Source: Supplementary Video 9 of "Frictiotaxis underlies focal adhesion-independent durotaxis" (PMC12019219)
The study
The authors place Walker 256 carcinosarcoma cells (a non-adherent rat tumour subline that moves without focal adhesions) in agarose microchannels of tuneable stiffness, nominally 10 × 10 µm in cross-section, and ask how confined cells without focal adhesions respond to the mechanical properties of their surroundings and what part actomyosin plays.

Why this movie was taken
It is a drug test of the role of myosin activity. The cells express Lifeact-GFP, which labels F-actin and is shown in greyscale (brighter means more signal). Upper panel: control cell given DMSO, the drug solvent. Lower panel: two cells in 30 µM Y-27632, an inhibitor of the kinase ROCK, used to reduce myosin activity; cells were kept in the medium for 30 min before filming. The matching figure panel is from channels of uniform stiffness. The channel walls are not marked. Single-plane live fluorescence; the printed clock runs from 0 to 615 s. Scale bar 10 µm in each panel.

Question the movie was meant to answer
Does reducing myosin activity change the shape, surface activity, actin signal or position of confined cells over time, compared with the control?

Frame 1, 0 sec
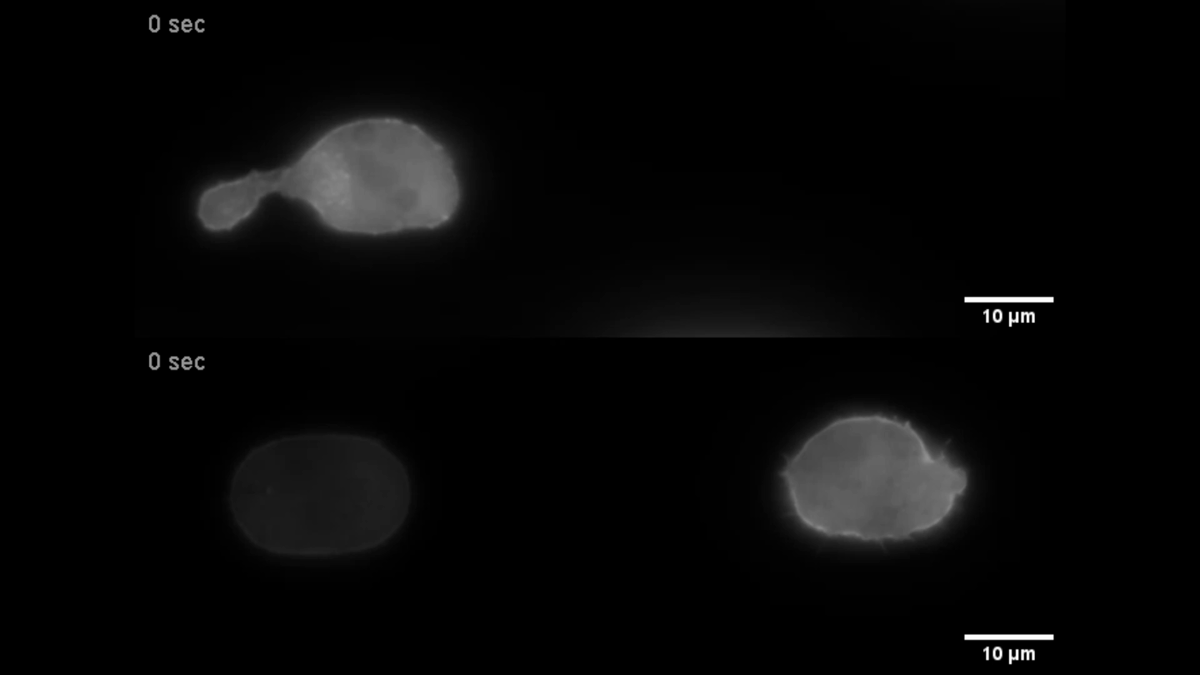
Walker cells without focal adhesions cannot pull on their surroundings through anchored sites. From other work, they move in confinement when myosin II contracts the actin cortex beneath the membrane: tension raises internal pressure, the front bulges or blebs, and cortex flowing rearward pushes the cell along by friction with the walls. ROCK sustains this contraction by promoting myosin light-chain phosphorylation, so Y-27632 should slacken the cortex while leaving actin able to polymerise.

The control cell is already strongly asymmetric. Its rounded body, about 13 µm across, narrows to a neck of 2–3 µm that joins a smaller bulb, and granular Lifeact signal gathers in the body beside the neck. Such a constriction probably reflects local cortical contraction, with the bulb either a uropod-like rear or a protrusion; only movement will tell which.

Both treated cells, 30 min or more into the drug, lack a neck. One is a smooth oblong with flattened sides, presumably pressed against the walls; its faint Lifeact may simply mean low expression. The other keeps a distinct F-actin rim, bears fine filopodia-like spikes and has a small blunt protrusion at one end, so actin still assembles at its surface. Whether any of these cells migrates cannot be judged yet.

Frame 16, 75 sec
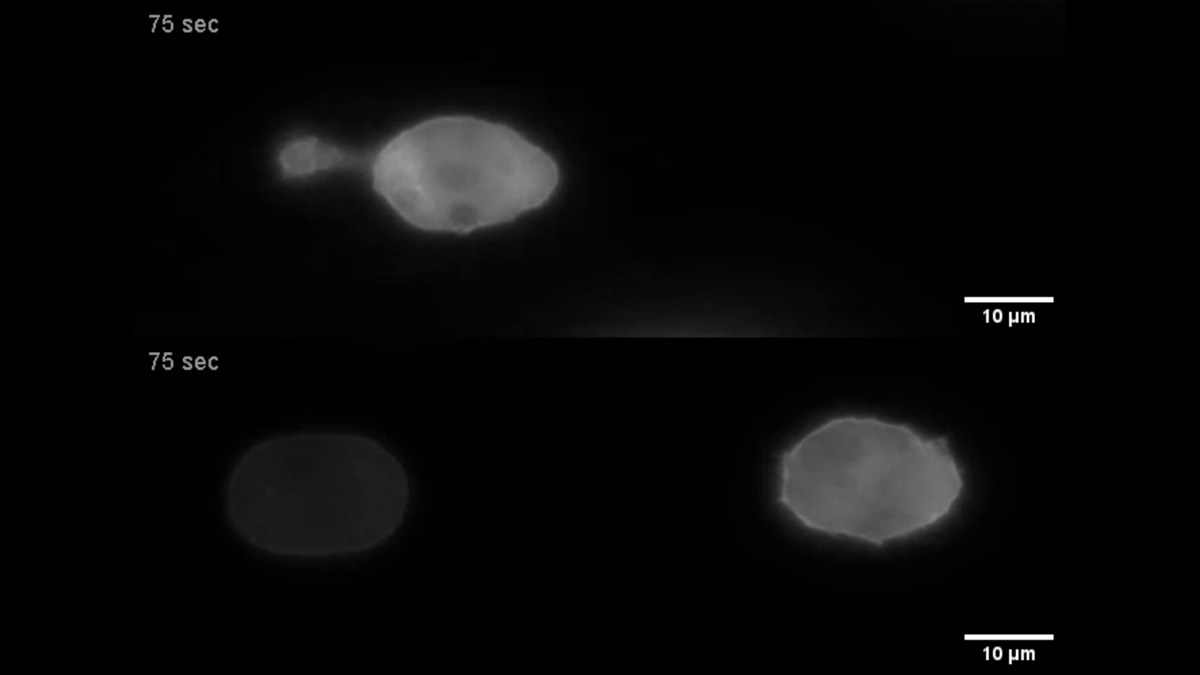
The control cell is migrating, and its direction settles the earlier question: the bulb and neck are a trailing uropod-like rear. In 75 s the front advances about 11 µm, roughly 9 µm/min, and the bulb follows by about 9 µm. The front advances by bulging. A rounded lobe swells from one flank by 15 s, a second displaces the leading edge by 30 s, and a narrower one tips the front at 60 s, leaving it tapered at 75 s. The flank lobe does not join this front: it stays at one place in the channel from 15 to 45 s while the leading edge moves about 7 µm past it, then flattens. Smooth lobes forming within 15 s, with little Lifeact rim at 30 s, suggest pressure-driven blebs rather than actin-pushed sheets. Rear contraction probably supplies the pressure; the bulb shrinks, perhaps as cytoplasm is squeezed forward, though it also drifts out of focus.

Both Y-27632 cells stay within about a micrometre of their starting positions. The brighter one slowly absorbs its blunt protrusion into an oval outline, while its spikes rearrange. Its surface actin remains active without producing displacement, consistent with lost contractile drive.

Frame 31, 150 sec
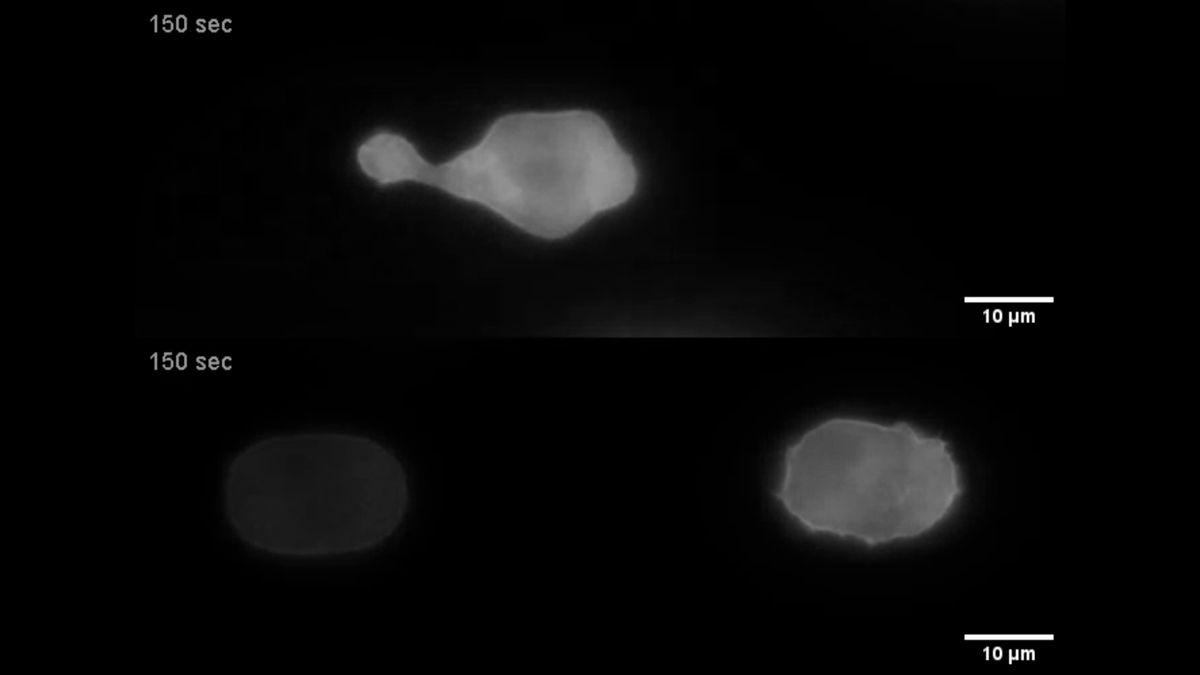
The control cell keeps crawling by repeated blebbing, its front and trailing bulb each advancing nearly 9 µm in 75 s (about 7 µm/min). The front works in steps: a lobe swells from one flank at 90 s without forward gain, then others bulge at the front by 105, 120, 135 and 150 s, shifting from side to side. Several are evenly filled with Lifeact, as expected if cytosol pours in before a cortex is rebuilt. The rear follows more steadily, and the body tapers into the neck.

A dark, vacuole-like spot near one flank stays nearly fixed relative to the channel from 75 to 120 s while the cell passes it. It could be coupled to cortex held by wall friction, though one spot cannot prove cortical flow. The bulb is larger and sharper again, so its earlier shrinkage was probably defocus.

The brighter Y-27632 cell only remodels small spikes and ruffles along its rim, and the dim one is unchanged. Neither blebs visibly nor travels, suggesting that surface actin turnover without ROCK-driven contraction is insufficient for movement.

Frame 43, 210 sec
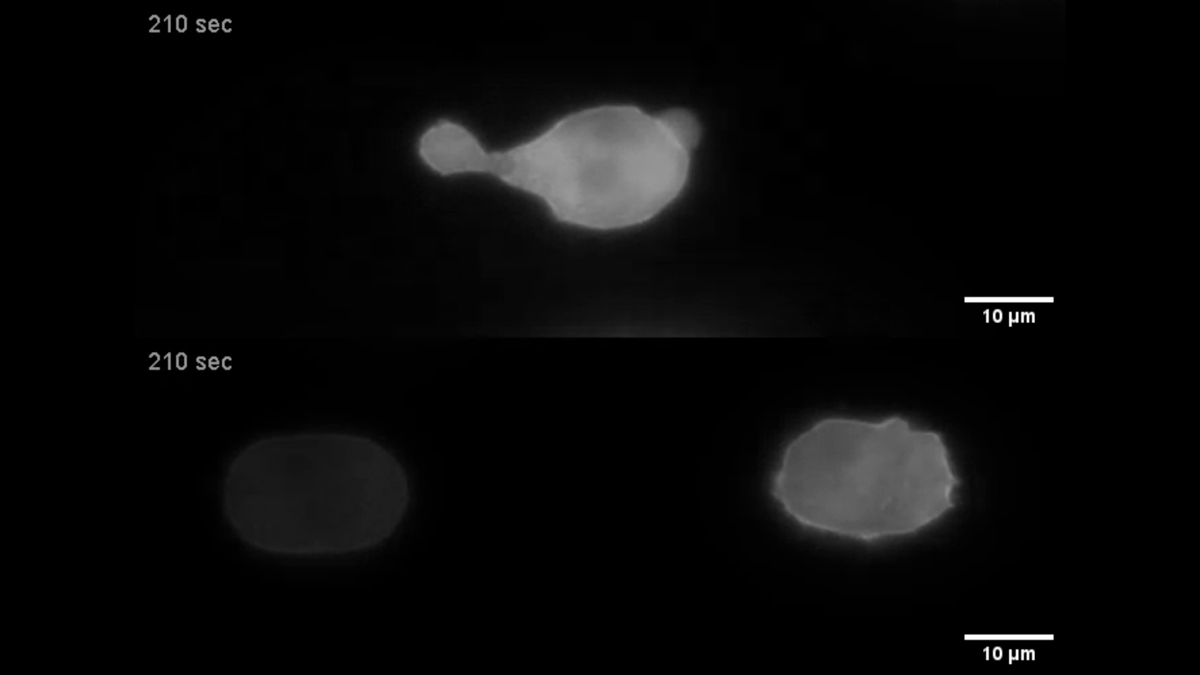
The control cell now shows the clearest evidence so far that its front advances by true blebbing. At 210 s a dim, rounded bulge about 4–5 µm wide stands on one side of the leading edge, and a Lifeact-rich line still runs across its base. That line is probably the old cortex left behind as the membrane detached and cytosol flowed out; the bulge itself has no obvious rim, as expected before new actin assembles. Earlier lobes appear on one flank at 165 s and paired across a cleft at 180 s, then merge into a tapered front by 195 s. The bulb follows by about 7 µm in 60 s, so the pace holds.

A dark, vacuole-like spot stays almost fixed in the channel from 180 to 210 s as the neck reaches it, again compatible with rearward flow relative to the cell.

The brighter Y-27632 cell reshapes a small flank ruffle and its spikes without net travel; the dim one is unchanged.

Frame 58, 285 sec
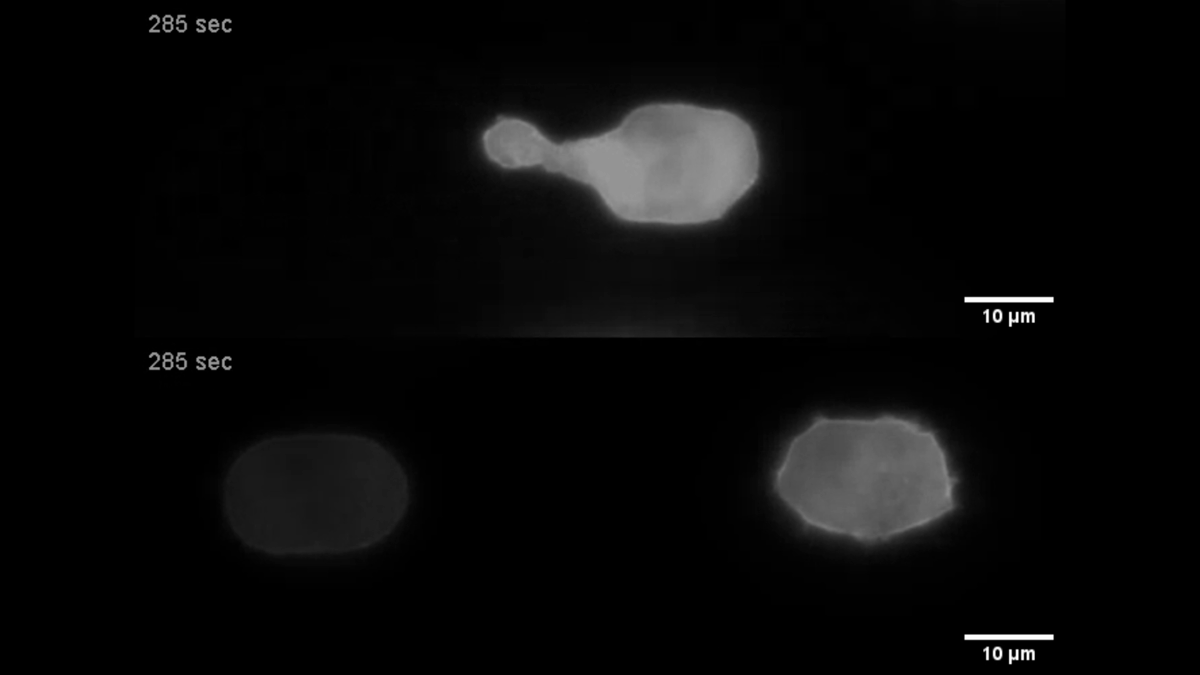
The control cell renews its front with blebs that alternate between the two sides of the leading edge. The dim bulge of 210 s is absorbed into a broad shoulder by 225 s, so its membrane is kept as forward gain rather than retracted. A new rounded lobe swells on the opposite side by 240 s and widens into the front by 255 s; the first side bulges again by 270 s, and by 285 s the front is blunt and the flanks nearly parallel. Alternation probably arises because newly rebuilt cortex resists pressure, leaving the other side weaker. Front and bulb both gain about 7 µm in 75 s, near 6 µm/min and slightly slower than before, so the rear keeps pace. The bulb keeps a speckled F-actin rim, consistent with mature cortex there.

The brighter Y-27632 cell flattens its flank ruffle and becomes more angular, with fewer spikes at one end, but does not travel. Its actin rim persists, so the cortex is remodelled rather than lost. The dim cell is unchanged.

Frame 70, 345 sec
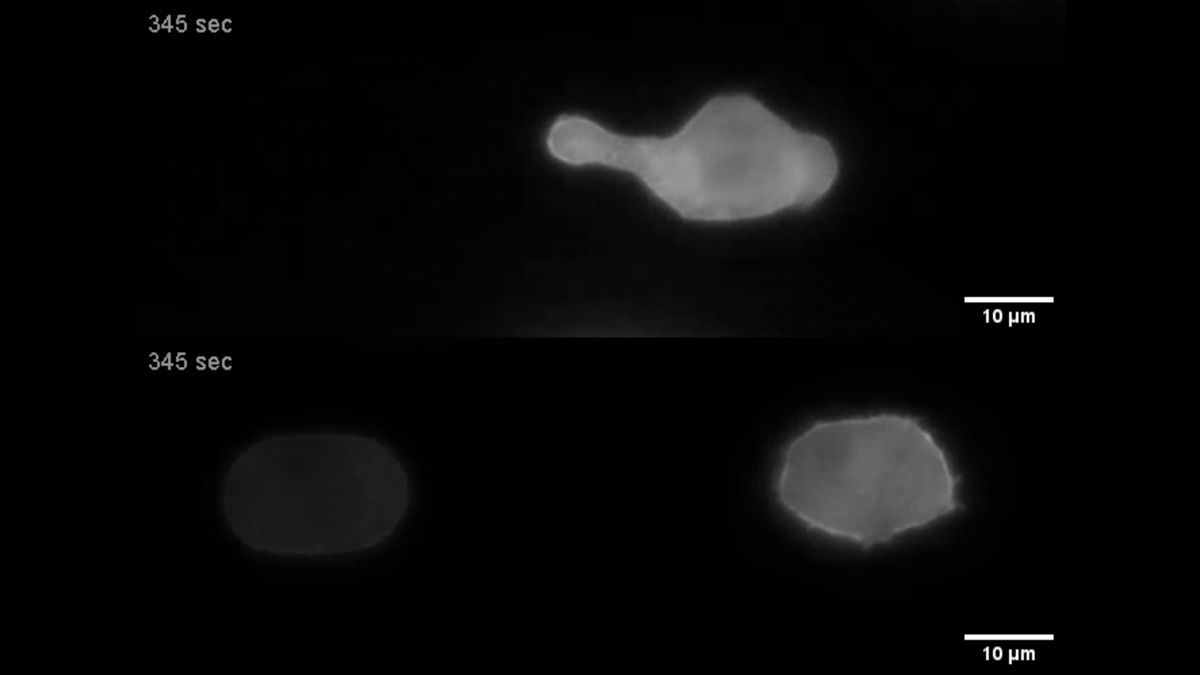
The control cell keeps turning internal pressure into forward motion, though not every bleb points forward. One front corner bulges at 300 s beside a smaller, dimmer bump, and both merge into the leading edge by 315 s. At 330 s a dim, flat-topped bleb, about 6 µm wide, rises from the flank over a brighter line, probably the old cortex. By 345 s it has been absorbed into a broad hump, while a new rounded bleb carries the front onward. The hump stays at nearly the same channel position as the bleb it replaced while the front passes ahead. That fits surface that is held against the wall and moves rearward relative to the cell; wall contact might also explain the flat top. The front gains about 9 µm and the bulb 7 µm in 60 s, so the cell lengthens slightly. The bulb keeps its F-actin rim.

The brighter Y-27632 cell rounds slightly and extends a short point from one flank, but neither treated cell visibly blebs or travels.

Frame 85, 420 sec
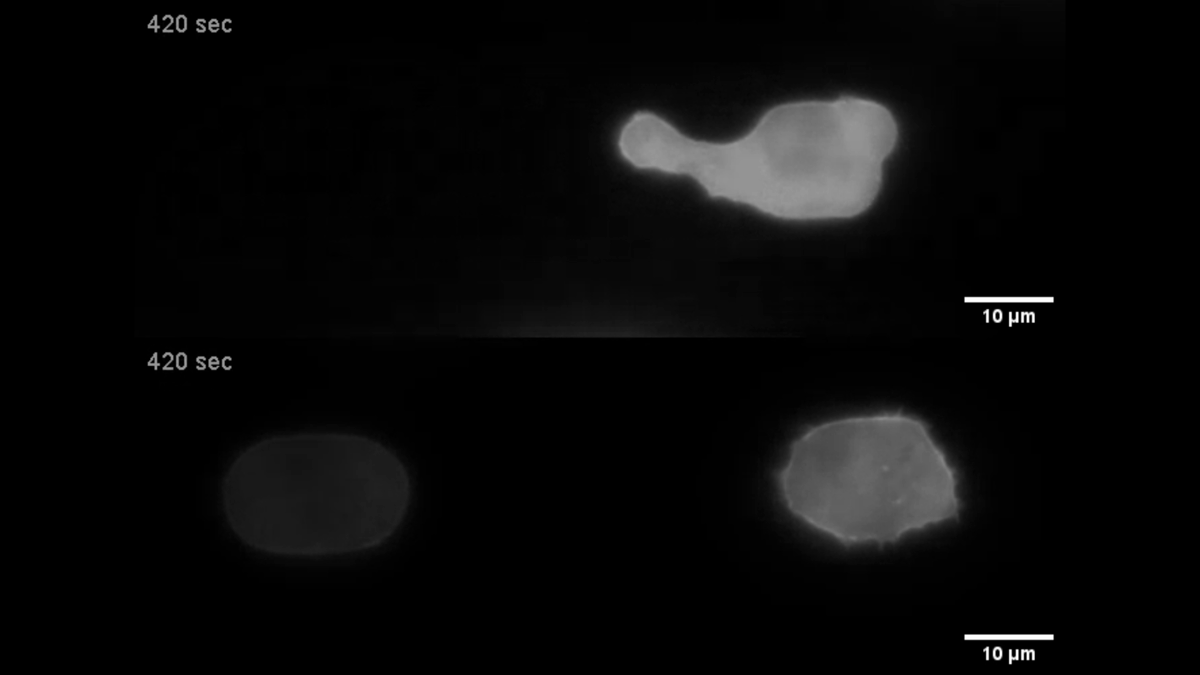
The control cell moves in bursts, with front and rear closely coupled. Its front gains about 7 µm in 75 s and the bulb 8 µm, undoing the slight lengthening before 345 s. Both ends nearly stall between 375 and 390 s, then each advances about 4 µm by 420 s, so pressure-driven bulging at the front and retraction at the rear probably share one contractile cycle. At 375 s pressure escapes in two places at once: a bleb swells at one front corner over a brighter line, probably old cortex, and a low, dim bleb about 4 µm wide lifts from the flank behind it. Neither carries the front far; the flank bleb has joined the body outline by 390 s and the corner bleb remains only as a slight bump. The opposite side bulges at 405 s, and by 420 s a rounded bleb is back on the first side. The large dim area in the body, probably the nucleus excluding Lifeact, travels with the cell, while the rear flank beside the neck becomes slightly wrinkled, perhaps as contraction shortens excess surface.

The brighter Y-27632 cell replaces its flank point with small spikes and shows clearer Lifeact puncta by 405 s, either internal actin patches or spikes seen end-on. Neither treated cell blebs or travels.

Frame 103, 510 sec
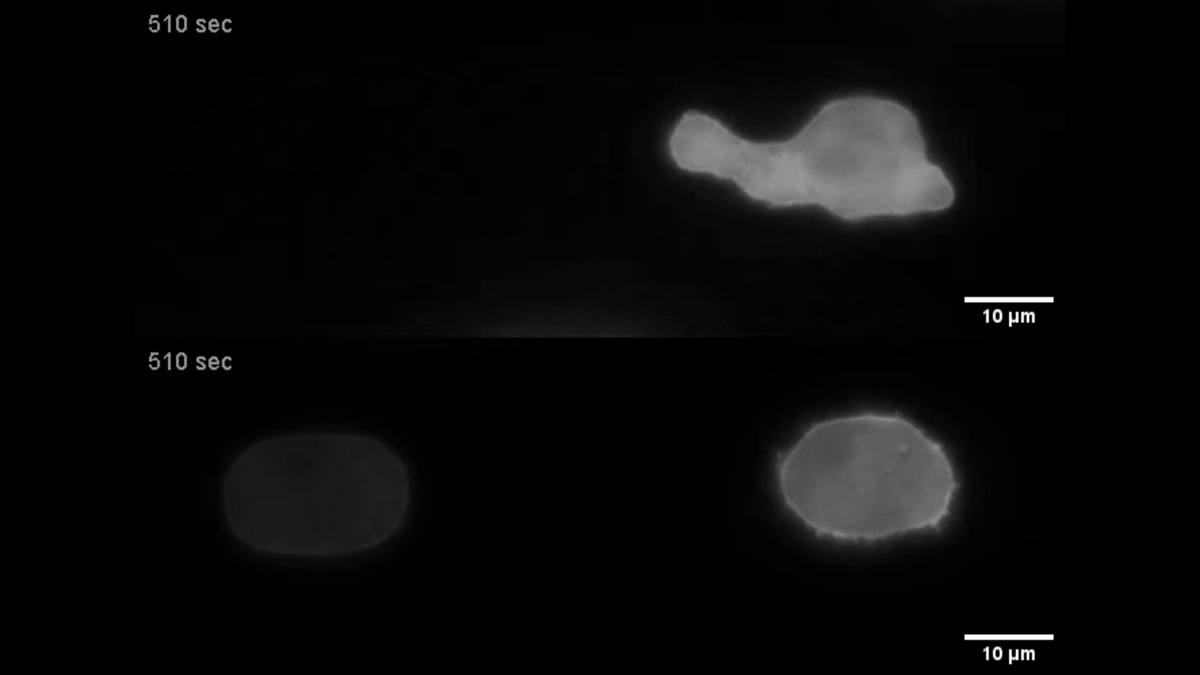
The control cell slows while its blebs point sideways and speeds up once one points forward. From 420 to 480 s the front gains only about 2 µm and the bulb about 3 µm. A small, dim bleb emerges from the flank near the front at 435 s and broadens into a hump. A new bleb then grows at the front corner on that side from 495 s, carrying the front about 4 µm forward in 30 s. The bulb keeps the same rhythm: it slows to about 0.5 µm per 15 s by 480 s and jumps about 1.6 µm between 495 and 510 s, as the front bleb inflates. Front and rear thus remain coupled within 15 s. Probably cytoplasm leaving the rear fills the bleb, so a forward outlet lets the rear retract, while weak cortex decides where pressure is released.

The hump stays within about half a micrometre of its channel position from 435 to 510 s as the front passes it, strengthening the case for wall-held surface moving rearward relative to the cell. The granular Lifeact behind the probable nucleus, present since the start, looks coarser by 510 s without becoming clearly brighter relative to the nucleus; cortex may accumulate and contract there.

The brighter Y-27632 cell loses its pointed corner and relaxes into a smoother oval with short spikes; neither treated cell blebs or travels.

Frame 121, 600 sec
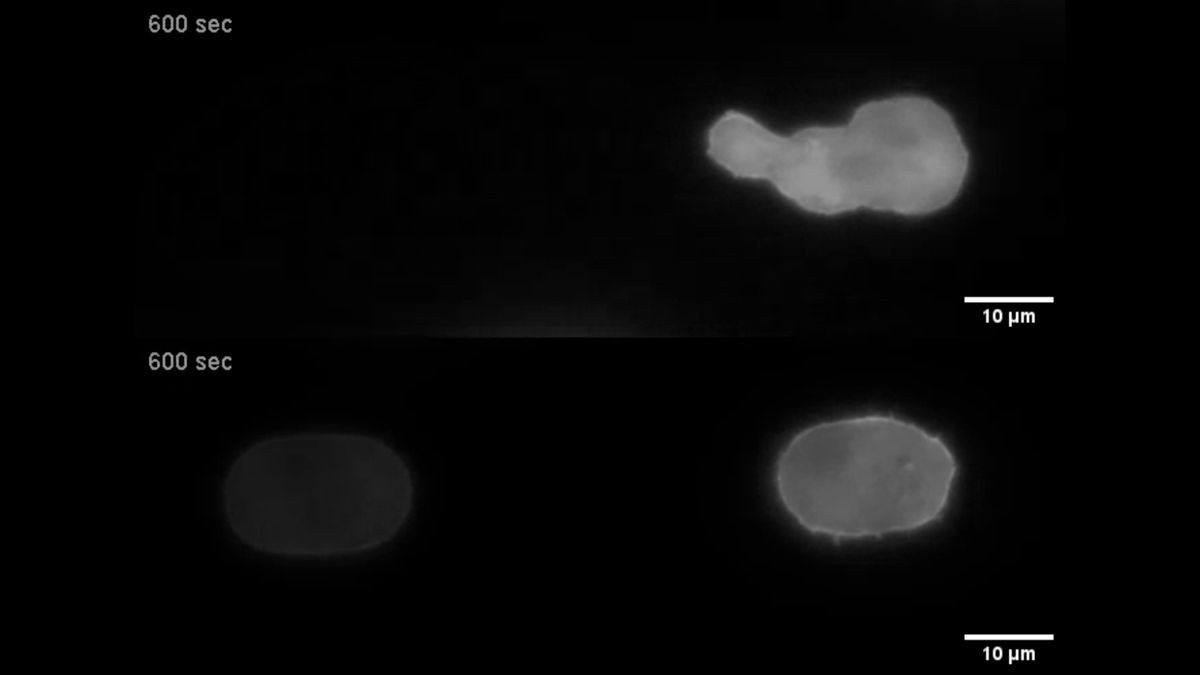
The control cell retracts its rear while its front barely advances, so it shortens from about 33 to 30 µm. The bulb moves about 4 µm in 90 s, mostly before 555 s and then slowly, against less than 2 µm at the front. Cytoplasm displaced from the rear probably fills out the pointed front: by 540 s the corner bleb has merged into a blunt leading edge as the opposite side fills, and the first few micrometres widen from about 9 to 11 µm. A small, dim bleb then rises from that side's shoulder at 555 s and is absorbed by 585 s, leaving a rounded front. Pressure is thus still being released, but partly sideways. The hump's rear slope also draws forward by several micrometres, so any wall hold is temporary. Granular Lifeact remains behind the probable nucleus, and from about 570 s the flanks step inward there, dividing a wide front from a narrower, Lifeact-rich rear. The slowing bulb briefly bears fine spikes at 540 and 555 s, perhaps new filopodia-like actin or strands left as the membrane retracts.

The brighter Y-27632 cell keeps its actin rim, with small spikes and a brief shoulder ruffle; neither treated cell blebs or travels. After ten minutes the contrast still favours ROCK-dependent contractility as the driver of blebbing migration, though only three cells are compared.

